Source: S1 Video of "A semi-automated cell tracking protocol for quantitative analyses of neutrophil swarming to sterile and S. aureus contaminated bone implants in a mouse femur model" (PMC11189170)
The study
The authors put a titanium pin through the femur of Catchup mice, film the bone marrow beside it in the living, anaesthetised animal by two-photon microscopy through an implanted lens, and develop a semi-automated way to track moving cells (Trainable Weka Segmentation, then TrackMate).

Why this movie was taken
It is the earliest of three times filmed (2, 4 and 6 h after implantation). Left: sterile pin. Right: pin contaminated with USA300 MRSA. Red is tdTomato, expressed by neutrophils; no bacterial channel appears in the frames shown. Each frame is a maximum projection of a stack 60 µm deep, drift-corrected; the workflow also subtracts stationary signal, though the caption does not say if that was done here. Circles and lines are tracking overlays; the meaning of their colours is not stated. Cells with displacement under 16 µm are not tracked. Frames are 30 s apart for 30 min. Scale bar 100 µm.

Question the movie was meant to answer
How do neutrophils near the pin move at 2 h, and does this differ between a sterile and a contaminated pin?

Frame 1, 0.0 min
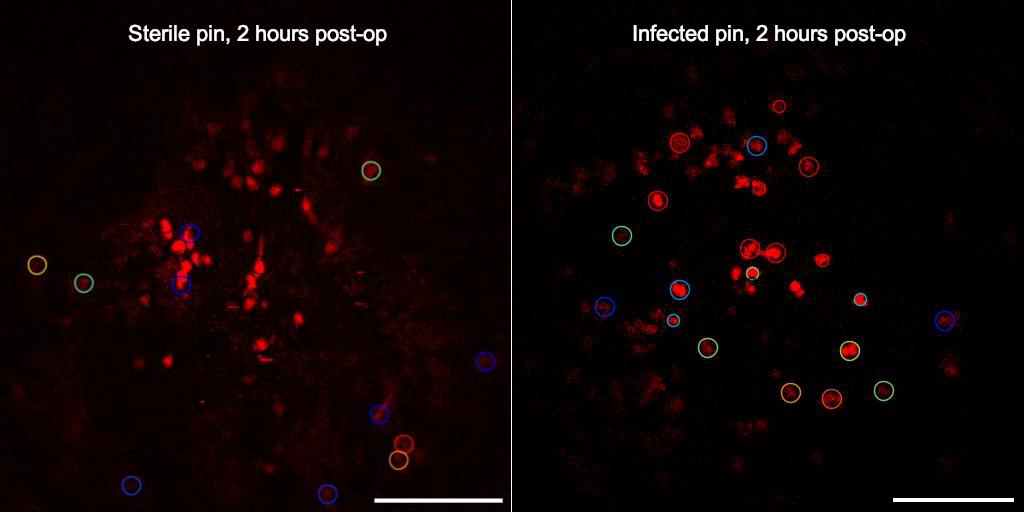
Bone marrow makes and stores neutrophils, and in Catchup mice tdTomato is driven from the Ly6G locus, so the signal marks mainly maturing and mature neutrophils. In resting marrow, CXCL12 acting on CXCR4 helps hold these cells back, while inflammatory CXCR2 ligands and G-CSF favour their release. Drilling and pinning the femur tears vessels and kills cells, so both marrows should contain damage signals. MRSA can add formyl peptides, phenol-soluble modulins and complement activation. In other tissues, neutrophils reaching such a focus release LTB4, which recruits more cells into a swarm. The experiment asks whether infection has already changed neutrophil migration by 2 h.

Neither marrow shows one dominant swarm. Beside the sterile pin, many bright neutrophils sit in a tight group and a short row, possibly along a vessel or tissue boundary, and most carry no tracking circle. Beside the contaminated pin, neutrophils are more dispersed, as single cells and small groups, and about twice as many are circled. Because short-displacement cells are excluded, this hints at more migration near bacteria, but one still frame cannot show movement, and missed detections could contribute. Dimmer cells may simply lie deeper. The pin surface and bacteria are not visible, so direction relative to either cannot yet be judged.

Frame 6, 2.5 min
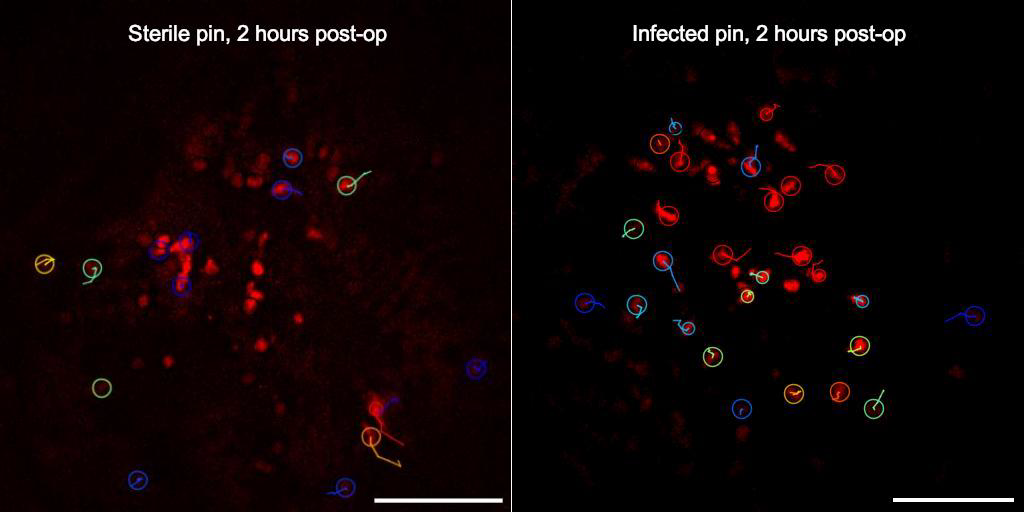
Neutrophils are already crawling in both marrows, so injury alone can mobilise them by 2 h, but more of them move near the contaminated pin. There, several tracked cells travel roughly 20-30 µm in 2.5 min, about 8-11 µm/min, a typical amoeboid pace for neutrophils in tissue. Some become elongated, consistent with actin pushing a leading edge forward while myosin contracts the rear. Their headings differ: two adjacent central neutrophils move apart, and others migrate outward or turn. This looks more like local searching, or responses to several weak cues, than one shared chemoattractant gradient.

Beside the sterile pin, the tight group and row largely hold position, probably retained by adhesion or CXCL12. Yet away from them, two neutrophils run about 30 µm in the same direction, ending beside a third. That could be a small local attraction, but three cells do not establish LTB4 relay or a swarm. Circles also sit on nearly stationary clustered cells, so they do not mark who is moving now.

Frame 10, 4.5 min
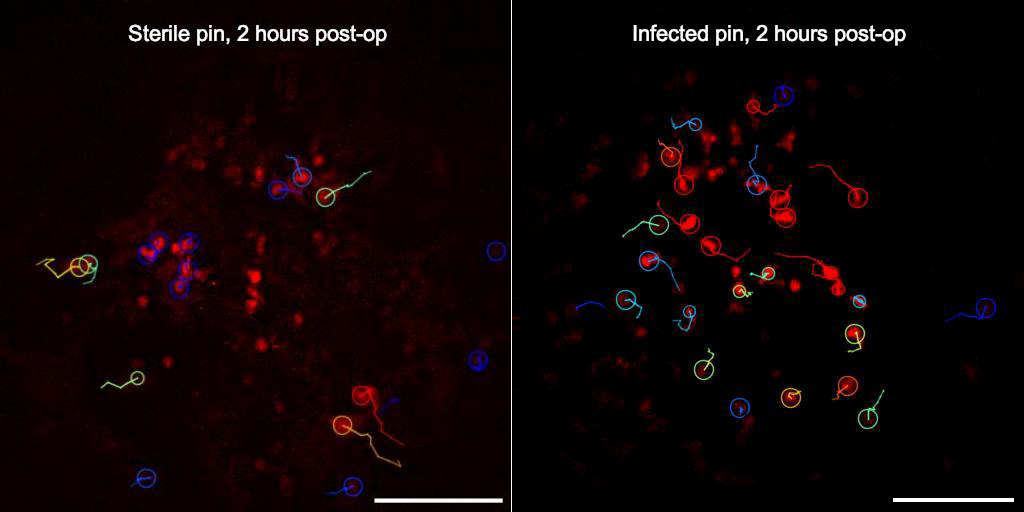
The fastest neutrophils crawl at about 12-14 µm/min in both marrows, so contamination has so far put more cells in motion rather than making the fastest ones faster. That would fit a chance-driven release from retention, with infection raising the number released.

Beside the contaminated pin, two central neutrophils travel 20-27 µm in tandem until their outlines nearly touch, and two others come together above them. Cells elsewhere head inward, outward or turn, and no third cell joins either pair. These are probably brief contacts, or cells sharing a path through the marrow; in projection they may also overlap at different depths. A swarm relayed by LTB4 should instead keep drawing in neighbours.

Beside the sterile pin, the tight group is loosening: its cells now stand apart from each other and its bright area is about 60% of the starting value, so retention there is already partial. One neutrophil crawls about 28 µm to a nearly stationary neighbour, and another keeps travelling inward toward two cells that lie close together. The pair I suggested might be attracted to a third cell has kept moving and drifted apart, from about 18 to 28 µm, which argues against local gathering there.

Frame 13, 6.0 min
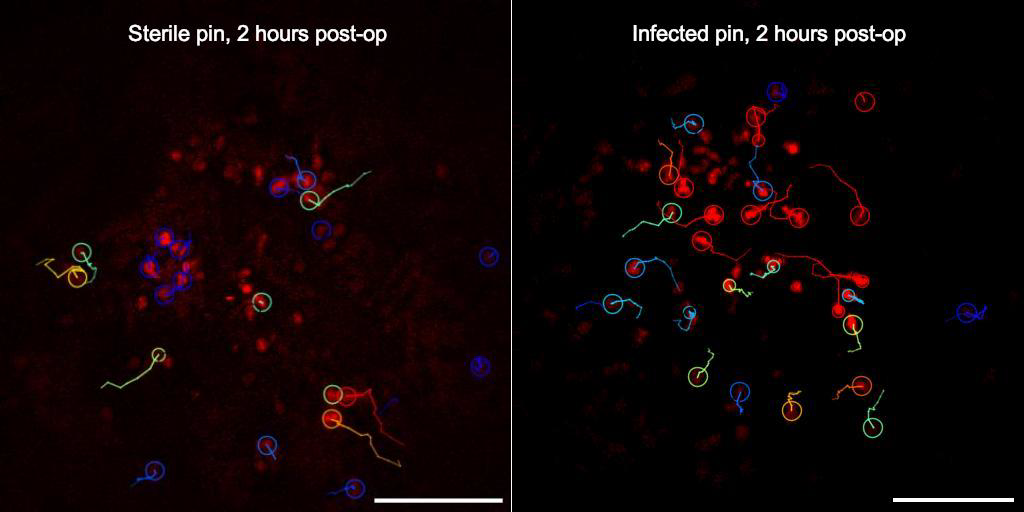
Neutrophils that met beside the contaminated pin have separated again, so those contacts were encounters rather than the start of a swarm. The upper pair now sits about 40 µm apart and the tandem pair about 33 µm, and one member of each has crawled roughly 27 µm in 1.5 min. That is about 18 µm/min, faster than before, though tracking is ambiguous where cells overlap. An LTB4-relaying focus should hold arrivals and add others; these neutrophils instead keep migrating, probably steered by their own polarity and the marrow's structure.

Beside the sterile pin, the opposite happens on a small scale: one neutrophil that started well outside has crawled in and stopped against two others, and an untracked cell lies beside them, so about four bright cells now sit within roughly 25 µm. A local cue or a shared stopping place could explain it. The original tight group, by contrast, has opened into a ring about 30-45 µm across, its cells shifting 8-12 µm, so it is neither firmly adherent nor attracting. Elsewhere one neutrophil covers about 24 µm, around 16 µm/min, ending next to a stationary cell, so top speeds remain similar. The travelling pair has closed to about 21 µm.

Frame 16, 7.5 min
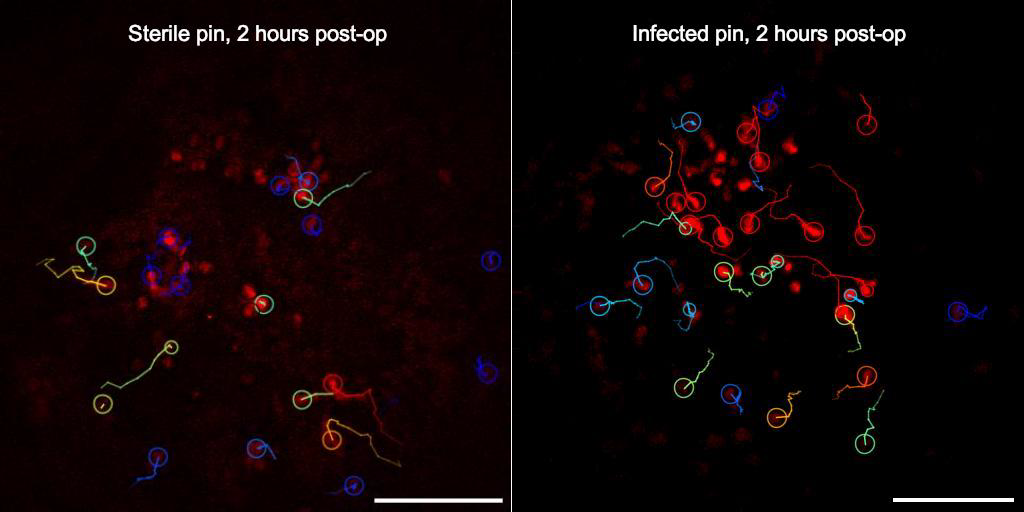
Neutrophils beside the contaminated pin now form their tightest meeting so far, which could be a small local attraction but is not yet a swarm. On one flank of the central population, about four cells lie within roughly 20-25 µm. One has crawled about 17 µm into the group, another turned sharply to enter it, and a third passed the first and moved away about 19 µm. One body now reads as two cells, more likely overlapping neighbours separating than division, since mature neutrophils no longer divide. A swarm relayed by LTB4 should hold these cells and draw in others. Elsewhere, the upper pair has spread to about 54 µm, and one tandem cell now overlaps another neutrophil, ending its separate track.

Beside the sterile pin, the small gathering formed at 6.0 min has held about four cells in place, and a further neutrophil just outside edges toward it, so injury alone can at least briefly hold neutrophils together. The travelling pair has parted again, from about 21 to 42 µm, while a third cell leaves in another direction; its earlier closing was therefore transient. One neutrophil crawls about 23 µm toward the original tight group, but that group is dissolving rather than recruiting: its centre is empty and its bright area is under half of what it was at the start.

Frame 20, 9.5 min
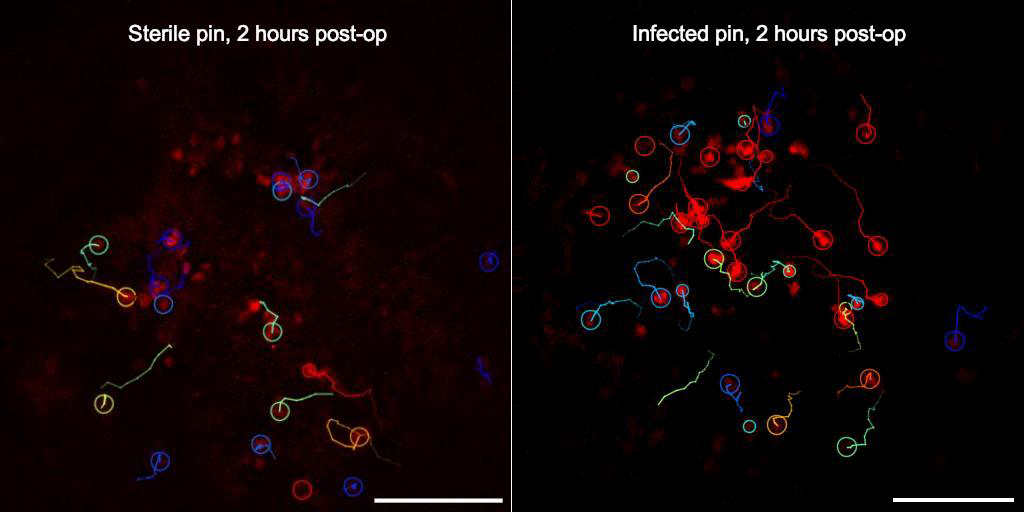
Neutrophils beside the contaminated pin keep meeting and parting, but contacts are becoming more common and some last longer, so weak local attraction is now more plausible. The flank group keeps at least three cells within about 20 µm. A dim fourth neutrophil slips out and is lost from tracking, and the one that passed through crawls about 30 µm in 2 min to another cell, where a third closes in. Above them, a neutrophil moves about 20 µm into untracked neighbours, forming a 30 µm-long bright body: too long for a typical single neutrophil, so probably several cells touching or overlapping in depth. These separate small foci do not yet form the growing centre expected of LTB4 relay. New circles on dim cells could reflect detection, so they do not prove recruitment.

Beside the sterile pin, the small gathering has held for over 3 min and the neutrophil approaching it has moved about 15 µm closer to its edge, so brief retention with a single further approach occurs without bacteria too. The original tight group has faded to about a fifth of its bright area, with one cell moving out of it, and the lone approaching neutrophil, advancing another 19 µm, meets only dim remnants. The travelling pair heads opposite ways and is now about 65 µm apart, while another neutrophil leaves its neighbours by about 22 µm.

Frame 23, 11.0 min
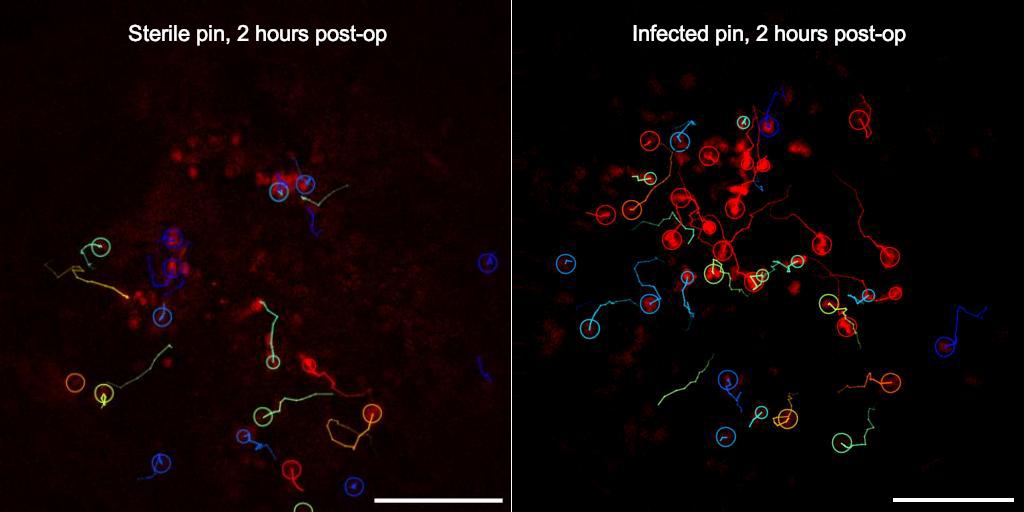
Neutrophils beside the contaminated pin are leaving the meetings that seemed to be lasting longer, so I now think weak local attraction is less likely than I suggested at 9.5 min. The flank group has opened into three cells about 32-35 µm apart, two of them having crawled roughly 15-17 µm outward. A neutrophil has also emerged from the long bright body and moved about 20 µm away, supporting the idea that several cells were touching or overlapping. Meanwhile two central neutrophils come to overlap, where their tracks could be swapped. Contacts break in one place as they form in another, without the retention and continuing arrivals expected of LTB4 relay; a crowded, motile population could produce this by chance.

Beside the sterile pin, one neutrophil crawls about 23 µm, near 15 µm/min, and the former travelling pair stays apart at roughly 60 µm. The small gathering still holds several cells, while the original tight group and the short row are down to a few dim cells. The lone approaching cell paused among those remnants before its tracking stopped, so it joined no growing cluster.

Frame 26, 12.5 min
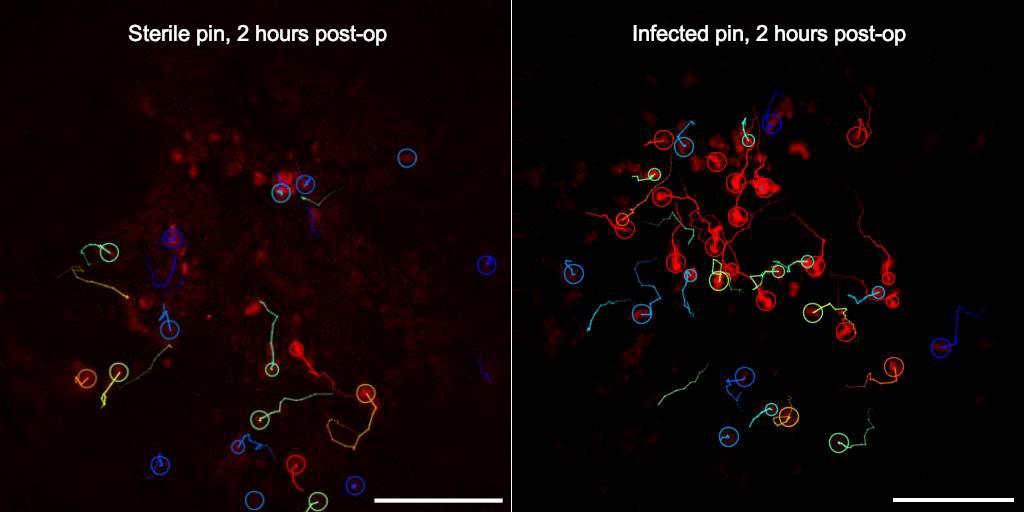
Neutrophils beside the contaminated pin keep exchanging contacts, which further weakens the case for lasting local attraction. The former flank group has opened again: its members crawl about 16-19 µm, two of them downward together and the third sideways, now nearly 60 µm from either. The overlapping central pair is about 26 µm apart, and the long bright body has resolved into at least two bright masses about 24 µm apart, one probably holding more than one cell. New meetings form meanwhile: one neutrophil crawls about 18 µm into contact with a central neighbour, two meet on the near flank, and three come within about 20 µm on the far flank. With no centre retaining its arrivals, this still looks like searching in a crowded marrow rather than LTB4-relayed swarming.

Beside the sterile pin, single neutrophils reach about 14 µm/min, similar to earlier speeds. Two neighbours move roughly the same way about 25 µm apart, which may mean a shared cue or path. The original tight group is now reduced to a few dim cells, while the small gathering that formed later still holds a few cells, over 6 min after it came together, without visible growth.

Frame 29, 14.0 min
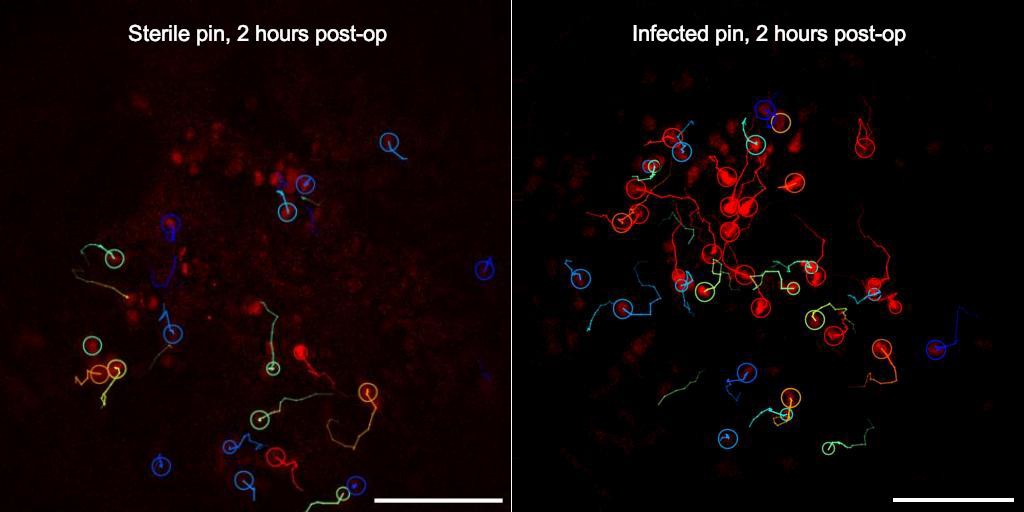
Neutrophils beside the contaminated pin show their clearest shared movement so far: four cells in a column crawl the same way, about 14-22 µm each. The two in the middle come within about 14 µm of each other. A common path between vessels or marrow cells could channel them, as could a local chemoattractant, but the cell ahead advances too, so this is streaming rather than collection at a fixed centre. The long bright body supplied one of the four, while another cell split from it and crawled about 26 µm the opposite way, confirming that it held several cells and arguing against one cue steering everyone. Contacts are mixed: central neighbours parted from about 13 to 36 µm, yet the near-flank pair closed to overlap and the far-flank trio still holds, so weak local retention remains possible.

Beside the sterile pin, individuals crawl about 16-21 µm, one of them out of the small gathering, whose bright area falls to about a third as it leaves; its retention, too, was temporary. A neutrophil on the site of the former tight group has crawled off by about 16 µm. The two neighbours that had moved alike close to about 15 µm. Neither marrow yet shows a growing swarm.

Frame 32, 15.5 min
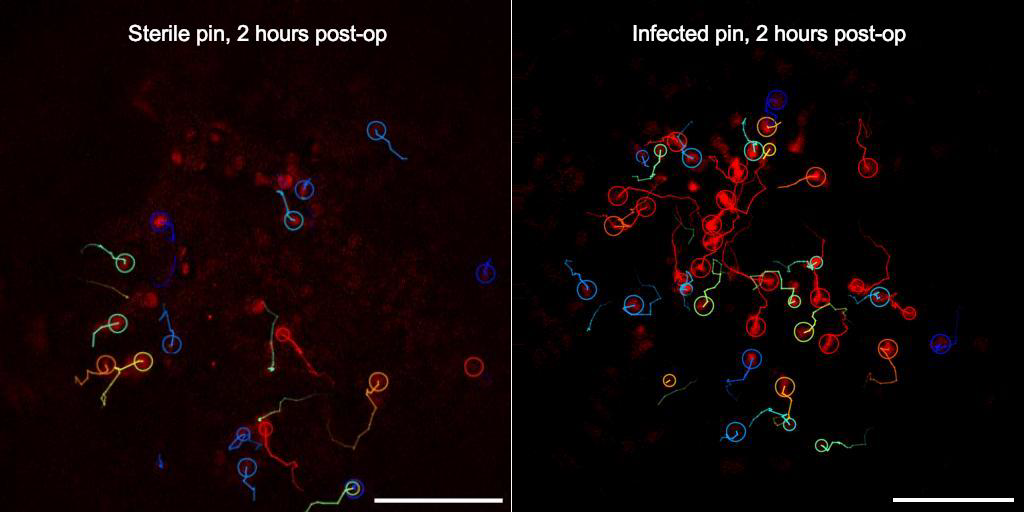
Neutrophils beside the contaminated pin keep streaming, but not as one unit, which favours a shared path or weak cue over a swarm centre. Three column cells crawl the same way for about 15-21 µm. The rear one closes from 20 to 13 µm behind the next, while the leader keeps its distance and moves on. A fourth starts alongside them, then turns within 1.5 min and crosses the other way, so any guiding cue does not command every neighbour. The far-flank trio has now spread over nearly 50 µm, weakening the local retention I left open at 14.0 min, and a touching central pair parts to about 28 µm. The near-flank pair still overlaps.

Beside the sterile pin, individuals reach 16-17 µm/min, matching the fastest near bacteria. The two neighbours that had closed to 15 µm separate to about 29 µm. Another cell crawls about 24 µm to where a neighbour's track has just ended, and a bright, blurred mass appears around it within about a minute, so several neutrophils may be meeting there, or rising from depth. The original tight group is down to one bright cell and two dim ones, so most of its neutrophils have dispersed, moved out of the imaged depth or been removed with the stationary signal.

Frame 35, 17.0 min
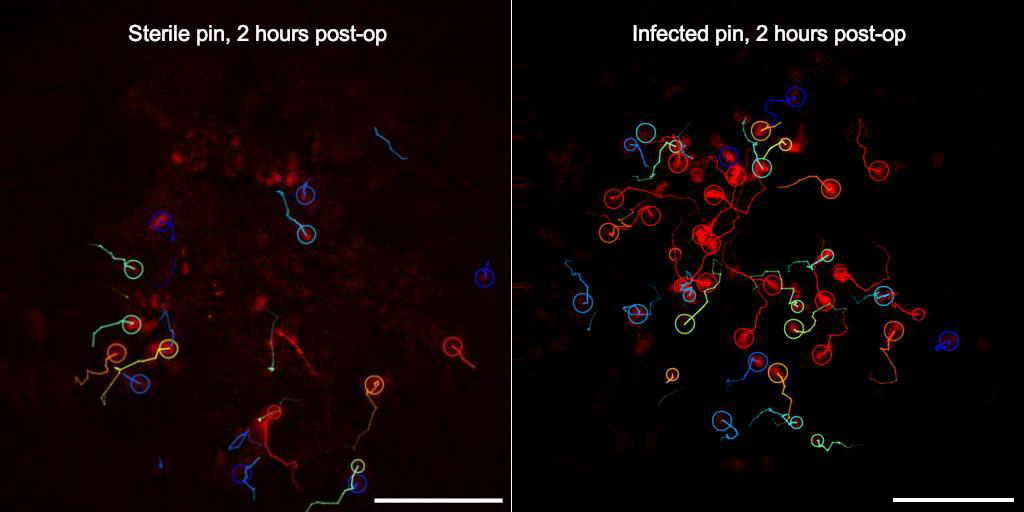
Neutrophils beside the contaminated pin are losing their column, which favours a temporarily shared path over one sustained attractant. Its front cell runs into the overlapping near-flank pair, but overlap there makes later identities uncertain, and two cells are soon about 23 µm apart. Behind it, one neutrophil nearly stalls, and the follower shifts beside it by about 11 µm until they overlap; the next cell back slips about 10 µm sideways instead of following. Other meetings dissolve: two upper cells part from about 12 to 27 µm and a far-flank pair from 21 to 40 µm. A cell just past the column still crawls about 23 µm outward.

Beside the sterile pin, five neutrophils along one flank crawl inward together, about 8-22 µm each, with four older trails pointing much the same way. Coordinated direction therefore does not require bacteria; injury signals or marrow structure could supply it. A cell opposite moves about 23 µm inward. Bright untracked cells now lie among the flank cells, so a small cluster could be starting, but no common endpoint is clear. The bright mass that appeared at 15.5 min persists as the cell that ran into it moves out on the other side.

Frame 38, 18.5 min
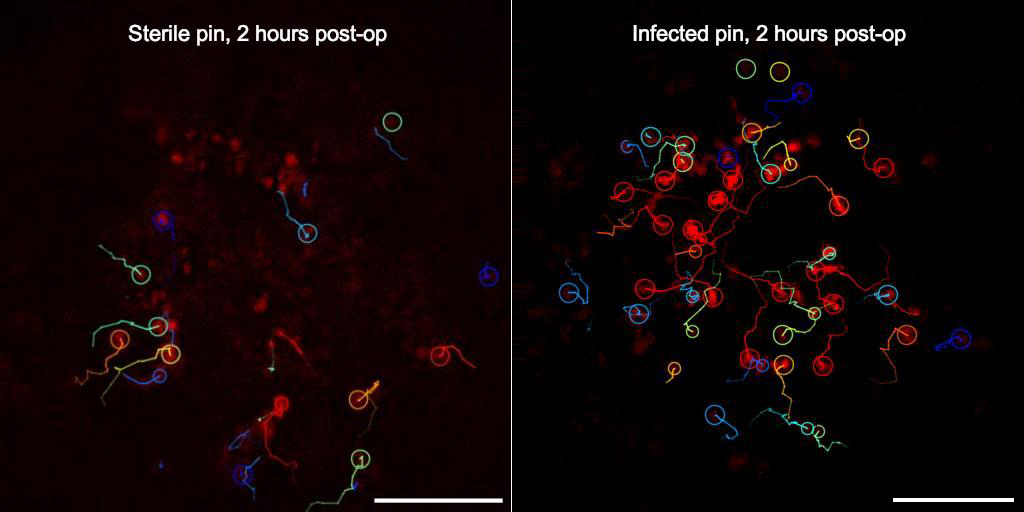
Neutrophils beside the sterile pin again hint at local gathering, so the inward flow I said had no clear common endpoint at 17.0 min may have one. One flank cell slows to about 4 µm of movement, while two others crawl about 16 and 21 µm, closing from roughly 35 µm to 19 and 24 µm from it, one of them up against a bright untracked cell. A cue from the slowed cell is possible, but a shared path or obstacle could do the same, and a fourth neighbour gets no closer.

Beside the contaminated pin, the stalled column pair stays overlapped and shifts only 7-10 µm, yet draws in no clear stream of arrivals. A cell from the overlapping near-flank group crawls about 30 µm outward, near 20 µm/min, although overlap makes its identity uncertain. Two other pairs close from about 22-24 to 9-11 µm, while another parts from 19 to 32 µm. Contacts still turn over without a growing swarm.

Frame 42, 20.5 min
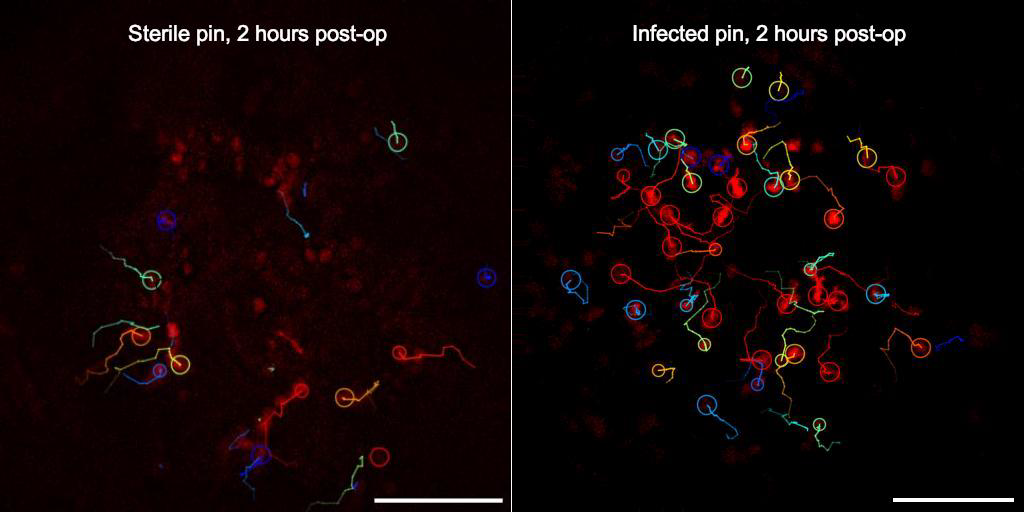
Neutrophils beside the sterile pin neither build up clearly nor disperse at the gathering I suggested at 18.5 min, so a weak cue and a shared stopping place both remain possible. The cell that had slowed crawls on by about 11 µm and now lies about 17 µm from a neighbour that has stopped. A fourth neighbour advances about 17 µm. Another's track ends against a bright untracked neutrophil, so the two may have met or overlapped, and arrivals cannot be counted fully. Across the marrow, one neutrophil crawls about 31 µm inward, near 16 µm/min, so injury alone still supports rapid migration.

Beside the contaminated pin, contacts keep turning over. An upper pair parts from about 14 to 38 µm, and a lower pair that had closed to 11 µm reopens to about 21 µm. Meanwhile, one neutrophil crawls about 20 µm toward a neighbour, closing from 31 to 17 µm, and another travels about 22 µm to a lower cell. These new meetings could reflect weak local attraction, but they form at separate places and no centre is yet accumulating cells, as LTB4 relay would predict.

